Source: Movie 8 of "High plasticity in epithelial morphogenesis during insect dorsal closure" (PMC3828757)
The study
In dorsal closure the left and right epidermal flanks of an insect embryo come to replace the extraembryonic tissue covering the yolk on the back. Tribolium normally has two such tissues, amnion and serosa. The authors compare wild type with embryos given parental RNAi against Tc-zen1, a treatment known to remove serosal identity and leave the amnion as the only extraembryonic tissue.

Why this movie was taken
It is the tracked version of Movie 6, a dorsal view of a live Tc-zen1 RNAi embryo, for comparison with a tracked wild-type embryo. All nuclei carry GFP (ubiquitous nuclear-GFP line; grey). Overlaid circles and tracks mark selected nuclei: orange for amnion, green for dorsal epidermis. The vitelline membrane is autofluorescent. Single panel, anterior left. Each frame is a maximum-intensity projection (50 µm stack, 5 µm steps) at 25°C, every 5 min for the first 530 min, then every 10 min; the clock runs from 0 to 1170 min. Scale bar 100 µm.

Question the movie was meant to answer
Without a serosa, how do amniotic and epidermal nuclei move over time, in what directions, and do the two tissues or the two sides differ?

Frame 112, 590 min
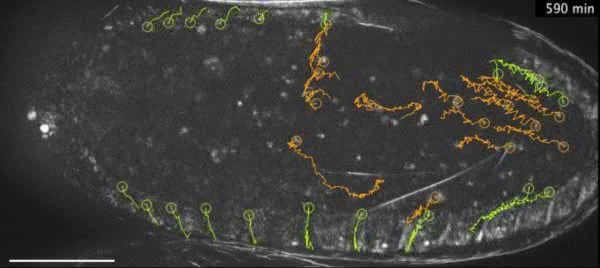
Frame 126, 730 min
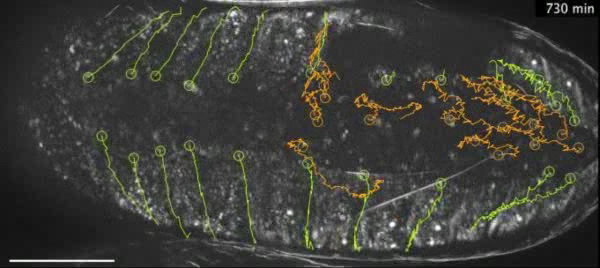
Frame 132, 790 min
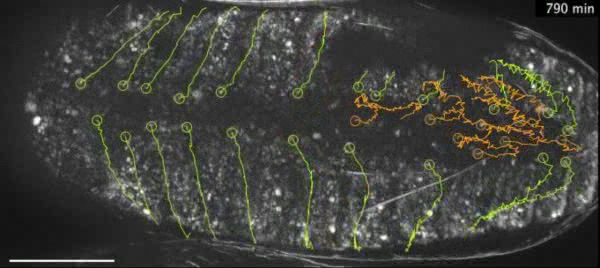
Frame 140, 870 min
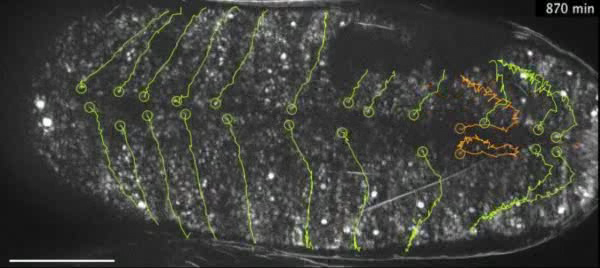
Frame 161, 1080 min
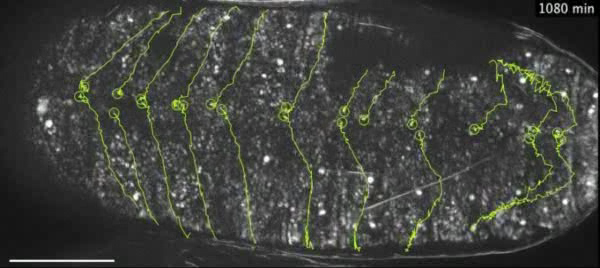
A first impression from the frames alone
Mid-body epidermis turns headward at the same time as the posterior amnion reverses. Seen: several epidermal tracks on this flank run almost straight toward the midline, or tailward, until about 730 min, then bend headward together. By eye they gain about 10-15 µm headward from 730 to 790 min and little more than that by 870 min. Tracks on the other flank also keep a headward component. This is the interval in which the notes report the amniotic reversal (17-29 µm), but the notes compared it with epidermis beside the abdomen, which moved only about 5-7 µm. Inference: a good part of the amniotic reversal may be shared with neighbouring epidermis, so it may reflect a body-wide longitudinal shift, or the amnion pulling the flank, and not an independent withdrawal. This weakens the earlier claim that carriage by the embryo cannot contribute.

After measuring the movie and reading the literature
Whole back shifts headward; posterior amnion starts earlier
Late in closure of one beetle embryo's back, skin and the remaining amnion shift headward together, as the authors already reported, but in this embryo 8 of 9 tracked amnion nuclei were already moving headward while the skin at the tail still moved tailward.

Late in dorsal closure the flanks of this serosa-less embryo stop converging straight across the back and bend headward. The first reader saw this by eye and suspected that the posterior amnion's reversal is partly the same motion. The bend is real: from 730 to 790 min, 3 of 3 lower mid-body tracks gain 11-14 µm, 3 of 3 upper tracks 10-17, and 4 of 4 tail tracks 5-8. In one interval, 750-760 min, 8 of 8 amnion and 10 of 10 neighbouring epidermal tracks step headward by 3-8 µm while the vitelline membrane stays still.

The interpretation holds in part. Subtracting epidermis at the same axial position removes 85% of the amnion's 730-790 displacement at mid-body, about 70% further back, half near x=500 and a third at the tail. Carriage therefore contributes. Against full independence, three of eight amnion tracks stay within 3 µm of the faster flank in that window.

'At the same time' is wrong for the posterior. From 690 to 750 min, 8 of 9 amnion tracks move headward by more than 3 µm, against 3 of 9 epidermal tracks and 0 of 4 at the tail. Seven of nine exceed the faster flank by more than 9 µm. The exceptions are o1, which moves with mid-body flank, and o9, which moves with the tail. The three early epidermal tracks are all mid-body. An earlier version mis-linked two circles; this is corrected.

Other embryos support the shared shift better than the lead. Wild-type flanks bend headward by about 8-19 µm, but only 1 of 3 wild-type amnion tracks leads, and a wild-type tail epidermal track also moves early. A lateral Tc-zen1 embryo shows a weak turn at its end. The lead is thus a one-embryo result.

The paper already reports the observation. Fig. 4 is titled for 'a global anteriorward shift', and 4E marks this bend on this flank. Fig. 2G3 draws the amnion's reversal. The text names embryonic flexure as the cause. All seven figures and Fig. S1 were viewed; I found no comparison of the two tissues' axial timing.

Seen: shared step, early amnion motion. Untested: flexure as cause, amniotic contraction, and whether the amnion pulls the flank, which needs ablation. Verdict: confirmed, in the source paper; shared motion right in part. Test: blind tracking of both tissues in several Tc-zen1 and wild-type embryos.

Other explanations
(a) Shared shift explains all of the amniotic reversal: about 10%. For: the 750-760 step is 80-127% shared in 7 of 8, and o1, o2, o4 are within 3 µm of the faster flank over 730-790. Against: 690-750, when 7 of 9 exceed the faster flank by >9 µm.
(b) Amnion pulls the flank headward: possible contributor, about 20%. For: amnion leads, and mid-body flank creeps early. Against: gB8 and 4 of 4 tail tracks did not follow for an hour; the step reaches anterior flanks within one frame. The deciding test (cutting or releasing the amnion) cannot be run on a movie.
(c) Stage drift: <3%, membrane static. Slow whole-embryo slide inside the membrane is not separable from a postural shift here.
(d) Projection: foreshortening on the curved tail biases µm values there (about 30% as a modest bias) and could make tail epidermis look slower than midline amnion. It would not reverse its sign.
(e) Twitch at 750-760: about 5-10%; displacement is retained to 870 min.

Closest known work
PMC3828757 (source, opened): nearest. Same embryo, same bend, same amniotic reversal, cause proposed. Left over: numbers for the shared fraction and the order of the turn at the posterior, in one embryo.
PMC4786423 (opened, passages): Tribolium amnion/serosa withdrawal, serosa as motive force; no axial comparison of amnion and epidermis found.
PMC11274815 (opened, passages): Tc-zen1 knockdown series with dorsal-closure movies; no axial comparison found.
PMC5851697, PMC9148979: search listing only, not opened; about which tissue pulls in flies.

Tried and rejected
Automatic backward tracking locked onto static trails, replaced by anchored tracking (13), itself corrected for o3/o7 (37). Pairwise membrane registration (14) replaced by template (18). Block matching on Movie 6 passed a 2-px control but failed near static streaks (12). WT automatic seeds often sat on trails (22, 26), and the ring score for the WT midline nucleus was captured by its trail; it was read by eye and from anchors (39). The first-version claim that gB8, tail-most amnion and tail epidermis turn alike, and that the WT amnion supports the lead, was narrowed. Movie 5 block matching: slight tailward drift until about 376 min, then +4 px headward mid-body in the last 32 min but 0 and -2 at the tail points; correlations 0.45-0.8 in the fast phase (32).

